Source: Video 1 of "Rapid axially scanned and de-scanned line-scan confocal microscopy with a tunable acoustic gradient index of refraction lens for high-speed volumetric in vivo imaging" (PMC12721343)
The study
The authors build a line-scan confocal microscope in which a lens oscillating at 70 kHz sweeps the focus through depth, so that each camera frame is a projection of a volume. They test it on beads, cleared mouse brain, cultured heart cells and mouse cortical blood vessels.

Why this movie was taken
It is part of the in vitro test of functional imaging. Cardiomyocytes isolated from neonatal C57BL/6 mice, grown in a dish and loaded with the calcium dye Fluo-3 AM (shown in grey; brighter when calcium rises), are filmed with no stated drug or stimulus. Single panel, 40x water objective; one frame is one depth projection, without separate z planes. The camera ran at 30 Hz for 10 s; the file has 280 frames and no printed clock, so exact timing is unsure. Scale bar 20 µm.

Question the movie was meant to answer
Do the calcium signal and the cell boundaries change over time, and how do any changes compare between different parts of the aggregate?

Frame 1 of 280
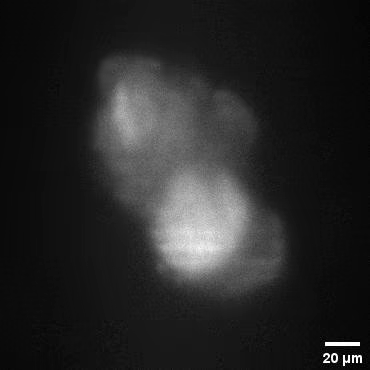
These neonatal heart cells have gathered into a clump roughly 150 µm long, and each carries the machinery for beating. In cardiomyocytes generally, an action potential opens L-type calcium channels, the entering calcium triggers ryanodine receptors to release more from the sarcoplasmic reticulum, and calcium binding to troponin lets the myofilaments shorten. SERCA and the sodium-calcium exchanger then clear the calcium and the cell relaxes; neonatal cells, with immature stores, lean more on entry and extrusion across the surface membrane. Gap junctions can pass excitation between neighbours, and cultured neonatal cells often beat without a stimulus. The movie tests whether Fluo-3 reports such transients here, whether cell edges move with them, and whether all parts take part together.

At this moment the aggregate is unequal: a rounded lobe about 55 by 65 µm, probably several cells, gives far more Fluo-3 signal than the flanking cells, and a smaller elongated patch at the opposite end is moderately bright. The lobe may hold high calcium, mid-transient or persistently as in stressed cells, but Fluo-3 is not ratiometric, so heavier dye loading or thicker tissue summed through depth would look the same. One frame cannot show whether anything is beating.

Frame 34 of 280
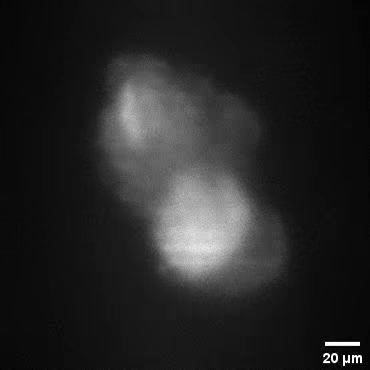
The aggregate probably finished a beat early in this interval and then rested. Within the first six frames, roughly 0.2 s, the elongated bright patch and end cap shift about 3.5 to 4 µm sideways and the small outlying cell about 2.5 µm, mostly in the first three frames, then all hold almost still for the remaining second or so. The rounded lobe moves only about 0.5 µm, so this is mostly deformation within the clump, not drift of the dish.

Over the same early frames, Fluo-3 signal falls modestly in the small outlying cell beside the patch group and in the cell flanking the lobe. Together these changes fit calcium being cleared by SERCA and sodium-calcium exchange as myofilaments relax, though the onset was not recorded and one displacement does not establish a rhythm.

The lobe stays bright while its neighbours settle, so a brief transient is now an unlikely explanation for most of its signal; persistently high calcium, heavier loading or greater thickness remain possible. Its near stillness could mean weakly contractile cells or firmer attachment.

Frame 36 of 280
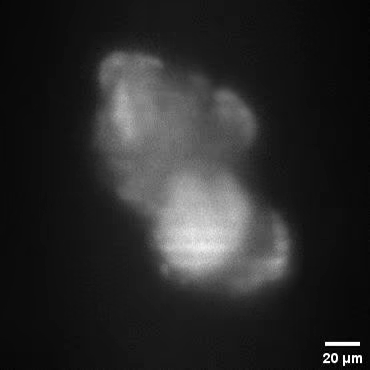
The aggregate fires a calcium transient and then contracts, and this time the onset is recorded. Within one frame, about 33 ms, Fluo-3 signal doubles in the outer rim of the cell flanking the lobe, and the end cap beyond the elongated patch and the small outlying cell reach about 60% of their rise. The patch has barely moved at that point. One frame later the patch, end cap and outlying cell have shifted together by about 3 to 4 µm, so calcium rises before force appears, as excitation-contraction coupling predicts.

The flanking rim is already at its maximum while the outlying cell is still brightening. Electrical spread across 150 µm usually takes only milliseconds, so this lag need not be a slow wave; a scanned line reaching cells at different moments within a frame, differing release or entry kinetics, or weak coupling could each produce it.

The lobe brightens by only about 5% and hardly moves, which separates it from cells whose signal rises by 65 to 115%. Scattered or overlapping light from neighbours could supply much of so small a rise. A second displacement of similar size strengthens the case for beating.

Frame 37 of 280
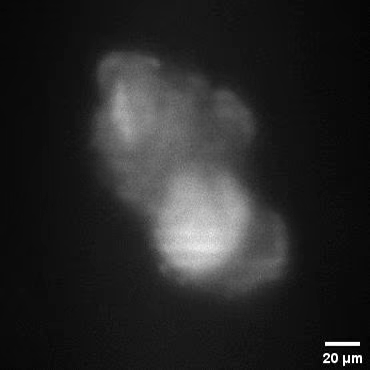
The responding cells lose much of their Fluo-3 signal in this one frame, while the patch group is still moving. The rim of the flanking cell gives up about 60% of its rise, and the end cap and outlying cell lose about half of theirs. The elongated patch also dims slightly, but it had hardly brightened, so its change probably comes from deformation more than from calcium. The lobe keeps nearly all its brightness, so a general loss of illumination is unlikely.

Falling calcium fits SERCA and sodium-calcium exchange, but in cultured neonatal cardiomyocytes clearance usually takes a hundred milliseconds or more, so a fall this steep in about 33 ms is suspicious. Contraction may have carried bright cytoplasm out of the sampled depth, or frames may be missing, since 280 is fewer than 10 s at 30 Hz would give. Brightness here is therefore a poor measure of decay rate.

The patch, end cap and outlying cell shift about 1 µm further, again together, as if mechanically linked. The lobe barely moves, consistent with its weak response.

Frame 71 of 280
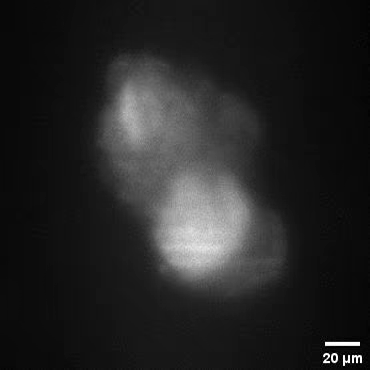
The responding cells relax and then rest, completing the beat whose onset was recorded. Recoil starts at once, with no long hold: within six frames, about 0.2 s at 30 Hz, the elongated patch moves back about 4 µm, the end cap about 5 µm and the outlying cell about 3.5 µm, undoing the contraction, and all then stay nearly still for almost a second. This return supports elastic recoil as cross-bridges detach, and the earlier reading of the opening movement as relaxation.

Fluo-3 signal also keeps falling in the outlying cell, end cap and flanking rim, mostly in the first two or three frames, with a slower decline afterwards. It does not rebound as the cells return to their resting place, so movement out of the sampled depth cannot explain most of the earlier steep drop. Calcium is probably being cleared by SERCA and sodium-calcium exchange, faster than I expected if the nominal frame rate is right.

The two relaxations are about 37 frames apart, suggesting a beat roughly every 1.2 s, but two beats cannot prove regularity. The lobe and patch stay bright through rest, so much of their signal is baseline: heavier loading, thickness or persistently high calcium.

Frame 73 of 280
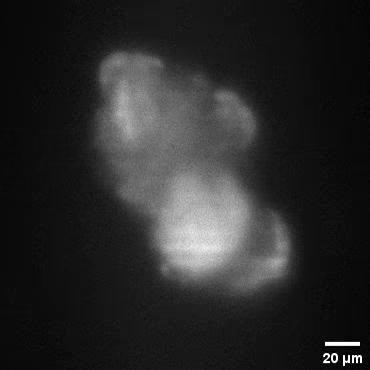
The aggregate fires again, and the beat repeats the earlier sequence: calcium rises before force. Fluo-3 jumps in the outer rim of the cell flanking the lobe within one frame, with only about a quarter of the full rise in the end cap and outlying cell. One frame later those two are much brighter, and the patch, end cap and outlying cell have shifted together by about 3 to 4 µm, as expected if myofilaments engage after calcium binds troponin.

The two recorded onsets lie 37 frames apart, about 1.2 s at 30 Hz, matching the spacing of the relaxations. Spontaneous pacemaking is likely, though the rhythm's regularity is still untested; clusters of primary mouse cardiomyocytes beat at a similar mean interval of 1.25 s elsewhere (PMC8178324).

The flanking rim leads again, so its lead is probably not chance. It may start the beat or release calcium faster, but line scanning reaches different cells at different moments within a frame and could create part of this lag. The lobe again brightens by only a few percent; its mostly steady signal is baseline.

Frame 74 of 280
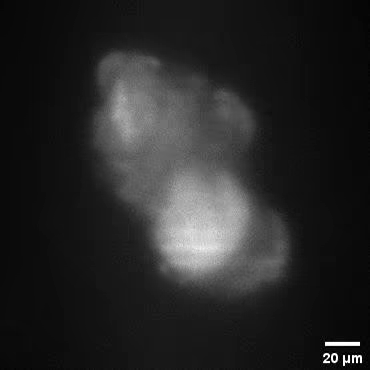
The aggregate is now in the phase where contraction continues while the calcium signal is already falling. Fluo-3 drops steeply in the outer rim of the cell flanking the lobe, and less in the outlying cell and end cap, while the patch, end cap and outlying cell shift together about 1 µm more in the same direction, to the peak of their displacement. In heart muscle generally, shortening outlasts the calcium peak because thin-filament activation and cross-bridge cycling lag behind free calcium.

The same one-frame fall came at this phase of the previous beat, 37 frames earlier, so it belongs to the beat, and randomly missing frames become a weaker explanation. SERCA and sodium-calcium exchange probably account for most of it, since the signal did not rebound when the cells recoiled last time; movement in depth, which a projection cannot show, may exaggerate the speed.

The lobe keeps its brightness and hardly moves, arguing against overall dimming and for a lobe that takes little visible part in the beat.

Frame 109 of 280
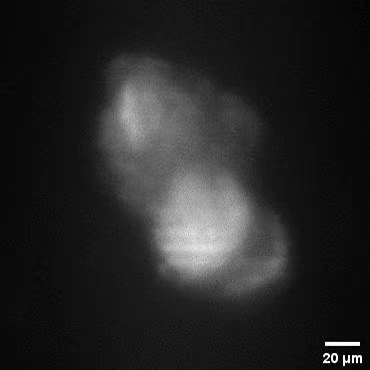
The aggregate relaxes, rests and begins a third recorded beat. Within six frames, about 0.2 s, the patch, end cap and outlying cell recoil together by about 3.5 to 5 µm and dim, as expected when calcium is cleared and cross-bridges detach; they then hold still for roughly a second. Now Fluo-3 has risen partway in the outer rim of the cell flanking the lobe, while the end cap and outlying cell are still dim and the patch has not moved, so calcium again precedes visible contraction.

This stage falls 37 frames after the last onset, the same interval as before, so the rhythm looks regular, near 50 beats per minute at 30 Hz, probably from spontaneous pacemaking.

The rim leads for a third time, but a small projection on the far side of the lobe rises with it, and the margin between patch and lobe comes next. The order follows position along the clump better than distance from the rim. A scan line sweeping that way would produce it, though fast spread in the same direction could too, so the lead does not make the rim the pacemaker. The lobe still shows little rise.

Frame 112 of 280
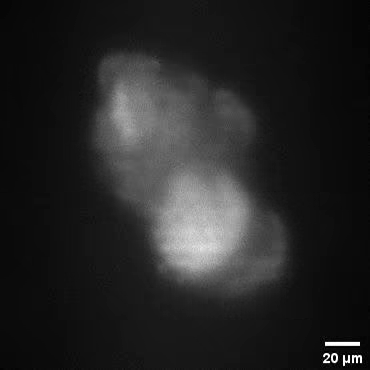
The third beat runs through peak calcium into sustained contraction. One frame after onset, Fluo-3 peaks together in the flanking rim, end cap and outlying cell. The rim's head start therefore does not give it an earlier visible peak, which favours near-synchronous excitation over a slow wave. The margin of the group between patch and lobe brightens too, so more of the clump takes part than the end cap, outlying cell and rim alone. The signal is strongest along outer edges, perhaps because calcium enters through the surface of neonatal cells with few T-tubules, though a thin outer layer of responsive cells would look similar.

The patch and end cap shift about 2.5 µm, then roughly 2 µm more, and then slip back by less than 1 µm. Fluo-3 keeps falling during that near-hold, so sideways motion cannot explain the latest dimming. This strengthens the case for real calcium removal, by SERCA and sodium-calcium exchange, while slower cross-bridge kinetics maintain shortening; movement in depth remains possible. The lobe again barely changes.

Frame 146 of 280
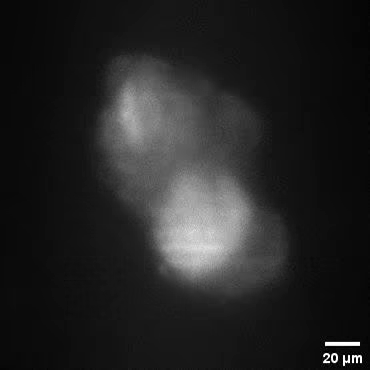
The aggregate relaxes from its third recorded beat and is still at rest. The patch, end cap and outlying cell recoil together by about 3.5 to 4.5 µm within six frames, roughly 0.2 s at 30 Hz, then hold still for nearly a second, as expected when cross-bridges detach and stretched cell contacts spring back.

Fluo-3 falls mostly during that recoil in the outlying cell, end cap and flanking rim, but the outlying cell dims a little more after it has stopped moving. Sideways motion cannot explain that tail, which fits slower calcium removal by SERCA and sodium-calcium exchange.

A 37-frame rhythm predicts an onset about now, yet the flanking rim remains dim and the patch is in its resting position. The fourth beat is therefore at least slightly late, so the timing is less exact than I implied; small variation is common in spontaneously beating cultures. The lobe again stays bright and nearly still.

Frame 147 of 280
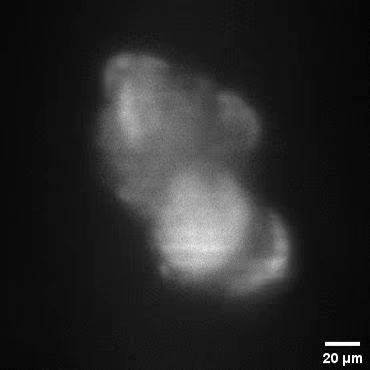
The aggregate fires its fourth recorded beat, only a frame later than a 37-frame rhythm predicted, so small timing variation or a period slightly over 37 frames explains the delay. Between two frames, Fluo-3 rises together in the outer rim of the flanking cell, the end cap and the outlying cell, and less strongly along the margin between patch and lobe. The patch has moved by about 1 µm, so calcium again precedes most of the shortening.

The rim shows no head start this time, which weakens its case as pacemaker. Its earlier leads could arise if excitation fell partway through a line scan, with the later-scanned cells already lit. Near-synchronous firing fits cells electrically coupled through gap junctions, though coupling was not tested.

The calcium signal again rises mainly at outer edges: the flanking rim more than doubles, while the cell's inner part rises by only about a fifth. Surface calcium entry or a thin responsive layer could explain this. The lobe brightens by about 4%, little enough that light scattered or overlapping from its neighbours could account for much of it.

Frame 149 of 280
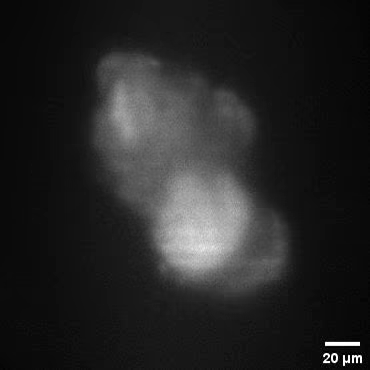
The aggregate is passing from the rising phase of its fourth recorded beat into shortening that is held as calcium falls, and the two steps separate in time. In the first frame the end cap, patch and outlying cell shift together by about 2 to 3 µm while Fluo-3 stays near peak in the end cap and outlying cell, and the flanking rim loses about a quarter of its rise. In the second they move less than 1 µm more, yet the signal drops clearly in the end cap and outlying cell and most steeply in the rim; the patch dims only a few percent.

The flanking cell's outline hardly moves during that drop, so sideways motion explains little of the fall. This strengthens the case for SERCA and sodium-calcium exchange removing calcium, although movement in depth could still exaggerate the speed. The cell's inner part does not brighten as the rim fades, so calcium spreading inward is not evident. The lobe stays bright and nearly still for a fourth beat, while active, shortening neighbours pull around it.

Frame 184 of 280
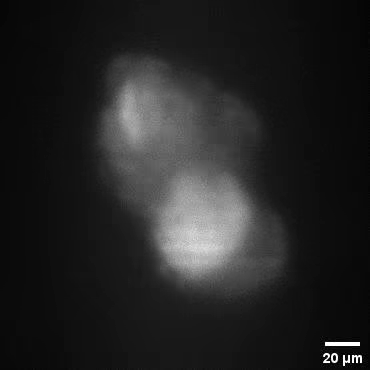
The aggregate relaxes from its fourth recorded beat and returns to rest, again with a fast step and a slow one. Within six frames, about 0.2 s, the patch and end cap recoil by about 4 to 5 µm and the outlying cell by slightly less, then all hold still for almost a second. The same resting shape returns each time, as expected when cross-bridges detach and elastic cell contacts spring back.

Fluo-3 falls most during that recoil, but the outlying cell and flanking rim fade a little further once motion has ended. This repeats the earlier tail and supports continued calcium removal by SERCA and sodium-calcium exchange. The margin between patch and lobe dims too, while patch and lobe stay bright.

No fifth onset is visible 37 frames after the fourth. A steady period slightly over 37 frames would explain both this and the previous late beat, so neither requires an irregular or slowing pacemaker.

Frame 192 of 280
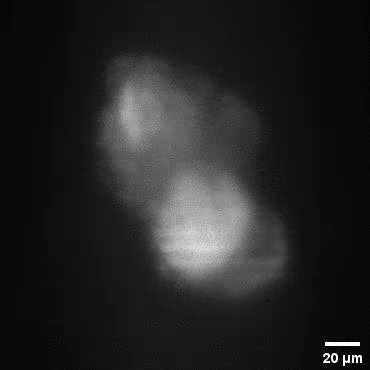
The aggregate stays at rest longer than before and then starts its fifth recorded beat. Fluo-3 begins to rise between the last two frames along the outer and lower rim of the cell flanking the lobe, reaching only a modest level so far, while the end cap and outlying cell remain dim and the patch has not moved, so calcium again precedes visible shortening.

The onset comes 45 frames after the fourth, about 1.5 s at 30 Hz, against 37 to 38 before. My suggestion of a steady period slightly over 37 frames was therefore wrong. Dropped frames would shorten this count, not lengthen it. A wholly missed beat should roughly double the interval, so the pacemaking cells, unidentified here, probably just depolarized more slowly to threshold. Such variability fits spontaneous firing better than fixed-rate pacing, but one long interval cannot show a lasting slowdown.

The rim's lead returns, though scan timing could still produce it. The lobe shows no clear rise.

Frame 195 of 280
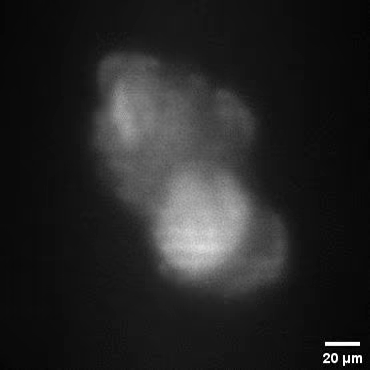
The aggregate completes the activation phase of its fifth recorded beat, and the longer rest has not obviously changed how it contracts. In the first frame Fluo-3 peaks together in the flanking rim, end cap, outlying cell and margin between patch and lobe, while the patch shifts only about 2 µm. The rim's lead at onset again gives it no earlier visible peak.

The patch moves about 2 to 3 µm further as the rim already dims, then nearly holds while the end cap and outlying cell fade clearly. This again fits SERCA and sodium-calcium exchange clearing calcium while cross-bridges sustain shortening.

In heart muscle generally, a longer pause can alter calcium release and force, but the 4 to 5 µm displacement and the relative size of the calcium rise resemble earlier beats. A small effect could be missed at this sampling. The lobe brightens by no more than about 2%, close to its own fluctuation at rest.

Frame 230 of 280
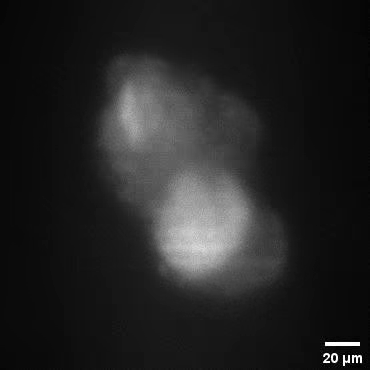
The aggregate relaxes from its fifth recorded beat and is still at rest. Within six frames, about 0.2 s, the patch and end cap recoil by roughly 4 to 4.5 µm to their usual resting position, while Fluo-3 falls in the outlying cell, end cap and flanking rim and changes little afterward. Relaxation after the long pause thus looks like the earlier ones, consistent with ordinary calcium removal by SERCA and sodium-calcium exchange, though the sampling could hide small differences.

The rest also bears on the rhythm. Had an independent 37-frame clock kept running through the late beat, the next onset was due about 30 frames after it, yet the cells show no rise or shortening then, or now at 38 frames. The late beat seems to have reset the cycle, as expected when each action potential restarts a pacemaker cell's slow depolarization. A further lengthening is possible but unproven. The lobe remains bright and nearly still.

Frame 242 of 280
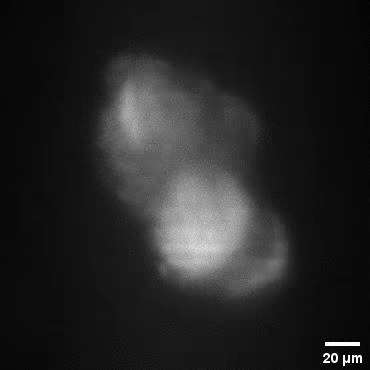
The aggregate fires its sixth recorded beat after an even longer rest. The flanking cell's rim shows no clear Fluo-3 build-up during the wait, then brightens sharply along its outer and lower edge within the last two frames. The end cap and outlying cell have changed little and the patch holds its resting position, so calcium again rises before visible shortening.

This onset comes 49 to 50 frames after the fifth, roughly 1.65 s at 30 Hz, following intervals of about 37, 37, 38 and 45. Two long intervals in a row could mean a slowing rhythm, perhaps from cooling, illumination stress or calcium buffering by the dye, none of which is tested here, or simply irregular firing of the unidentified pacemaker cells. Five intervals cannot decide between these.

A small projection at the lobe's lower edge brightens with the rim, as it did at the third onset, hinting at responsive cytoplasm beside the lobe, which itself shows no clear rise.

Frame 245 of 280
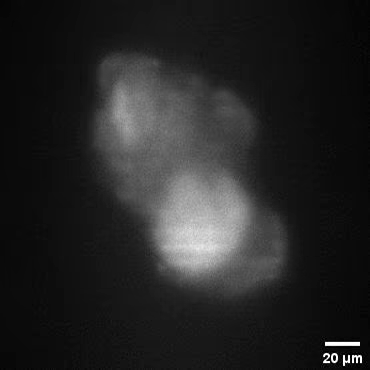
The aggregate carries its sixth beat from peak calcium into sustained shortening, and the longer rest has not visibly weakened it. In the first frame Fluo-3 peaks together in the flanking rim, end cap, outlying cell and outer margin between patch and lobe, while the patch and end cap have already shifted nearly 3 µm. They move 1 to 2 µm more as the rim dims steeply, then slip back by only about 0.5 µm while the signal keeps falling. That order again fits SERCA and sodium-calcium exchange lowering calcium while cross-bridges maintain tension.

The 4 to 5 µm displacement matches earlier beats, so the longer interval probably arises in the pacemaking step rather than in failing calcium release or myofilaments, though this sampling could hide small changes.

The small projection at the lobe's lower edge stays bright through the peak, then fades with the other responding parts. It therefore probably has its own transient, beside a lobe that brightens by only about 4%.

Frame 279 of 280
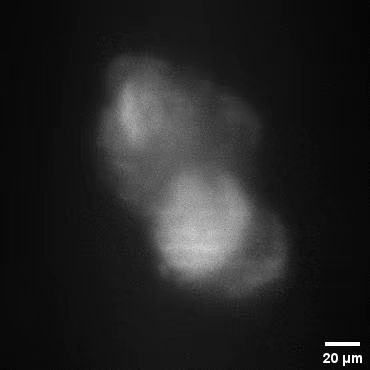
The aggregate relaxes from its sixth beat, rests, and appears to begin a seventh. Within six frames, about 0.2 s, the patch and end cap recoil by 4 to 5 µm to their usual resting position while Fluo-3 fades in the outlying cell, end cap and flanking rim. This repeats the relaxation expected as SERCA and sodium-calcium exchange clear calcium and cross-bridges detach.

Now the flanking cell's outer and lower rim has brightened again, with the small projection beside the lobe, while the outlying cell stays dim and the patch has not moved. That is the pattern of earlier onsets, with calcium again ahead of shortening.

This onset comes about 37 frames after the sixth, after intervals of 45 and 49 to 50, so the two long intervals were not the start of a steady slowdown. The unidentified pacemaker cells more likely fire at variable intervals, and lasting damage from light or dye becomes a weaker explanation. The lobe shows no rise at this onset and only small ones at earlier calcium peaks, for reasons a non-ratiometric dye cannot settle.

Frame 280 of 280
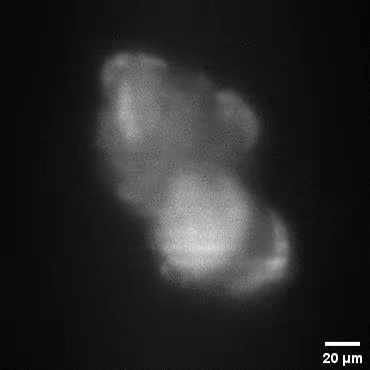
The seventh beat is confirmed: the aggregate goes from the start of a calcium rise to widespread activation in this last frame. Fluo-3 brightens strongly in the end cap, the outlying cell, the flanking cell's outer rim and the margin between patch and lobe. The patch and end cap shift together by about 2 to 3 µm, so shortening has begun but its full extent is not recorded. The flanking cell's inner part stays dim, again placing the visible response at outer edges.

Across the movie, calcium repeatedly rises just before or with the start of movement, and these parts fire nearly together, as expected of electrically coupled cells, though coupling was not tested. Their rhythm varies, with intervals of about 37 to 50 frames, which fits spontaneous pacemaking. The lobe brightens at most slightly and keeps its place, so it differs in response as well as baseline; dye loading, thickness, overlapping signal or raised calcium in weakly responsive cells could explain this.

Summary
These neonatal cardiomyocytes beat without a stated stimulus. In heart cells generally, an action potential admits calcium and triggers store release, calcium-bound troponin permits shortening, and SERCA and sodium-calcium exchange restore rest. The movie shows the calcium and movement steps, but not these molecules.

At nominal 30 Hz, the aggregate finishes one relaxation in the first 0.2 s. It then starts seven calcium transients near 1.1, 2.4, 3.6, 4.9, 6.4, 8.0 and 9.3 s, the last cut off by the end. In each, Fluo-3 rises within one or two frames in the flanking rim, end cap, outlying cell and group margin. The elongated patch and its neighbours shift about 3.5 to 5 µm, reach their furthest point one to two frames after the calcium peak, and return to rest over the next 0.2 s or so without a long hold. Calcium signal has mostly gone by mid-recoil and does not rebound at rest. Rests last roughly a second or more. Intervals range from about 37 to 50 frames, without a steady trend. The bright lobe moves by only about 0.5 µm and brightens by 2 to 5% per beat. Resting signal in lobe and patch sinks about 7% over the movie, probably bleaching.

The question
The movie answers clearly that both calcium signal and boundaries change, repeatedly and in order. Fluo-3 brightens before most of the movement (frames 35, 72, 109, 147, 192, 242), and shortening grows or is largely held as it falls (74, 112, 149, 195, 245).

Regional comparison is answered only partly. The rim more than doubles its signal and the end cap and outlying cell rise by about two-thirds, nearly together; the margin rises by about 37%. The patch moves with them but hardly brightens, and dims slightly while displaced; the lobe shows little change. Frames 147 and 195 contrast early transient with late contraction. The rim leads when an onset is caught partway through a frame. The order then follows position along the clump better than distance from the rim, as scan timing would produce, though fast spread is not excluded. Depth projection and a non-ratiometric dye prevent comparing absolute calcium, true decay rates or three-dimensional shortening.

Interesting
1. Calcium signal rises mainly along outer edges, while the flanking cell's inner part gains only about a fifth (73, 147, 280). Surface entry in cells whose T-tubules are still immature (these appear gradually in development, PMC6441900), or a thin layer of responsive cells, could explain this. The pattern is reliable; its cause is uncertain. Depth-resolved imaging with a membrane marker, with nifedipine or ryanodine, would help separate them.

2. Beat interval varies by about a third, yet patch displacement stays near 4 µm. Variable pacemaker depolarization with preserved contractile machinery could explain it; clusters of primary mouse cardiomyocytes elsewhere beat about every 1.25 s, with variation sometimes larger than in single cells (PMC8178324). I am moderately sure, given seven onsets. Longer voltage and calcium recordings, with electrical pacing and controlled temperature and light, would test it.

3. The lobe's small rise is not uniform: the side facing the flanking cell is brightest at the calcium peak and then fades, while the opposite side stays slightly bright for two or three frames more. Neighbouring light could explain the first and the lobe's slight shift much of the second; a weak, slow transient of its own is possible. Confidence is low. A ratiometric dye, a calcium-insensitive volume dye and cell-type staining would distinguish them; blebbistatin would remove movement.

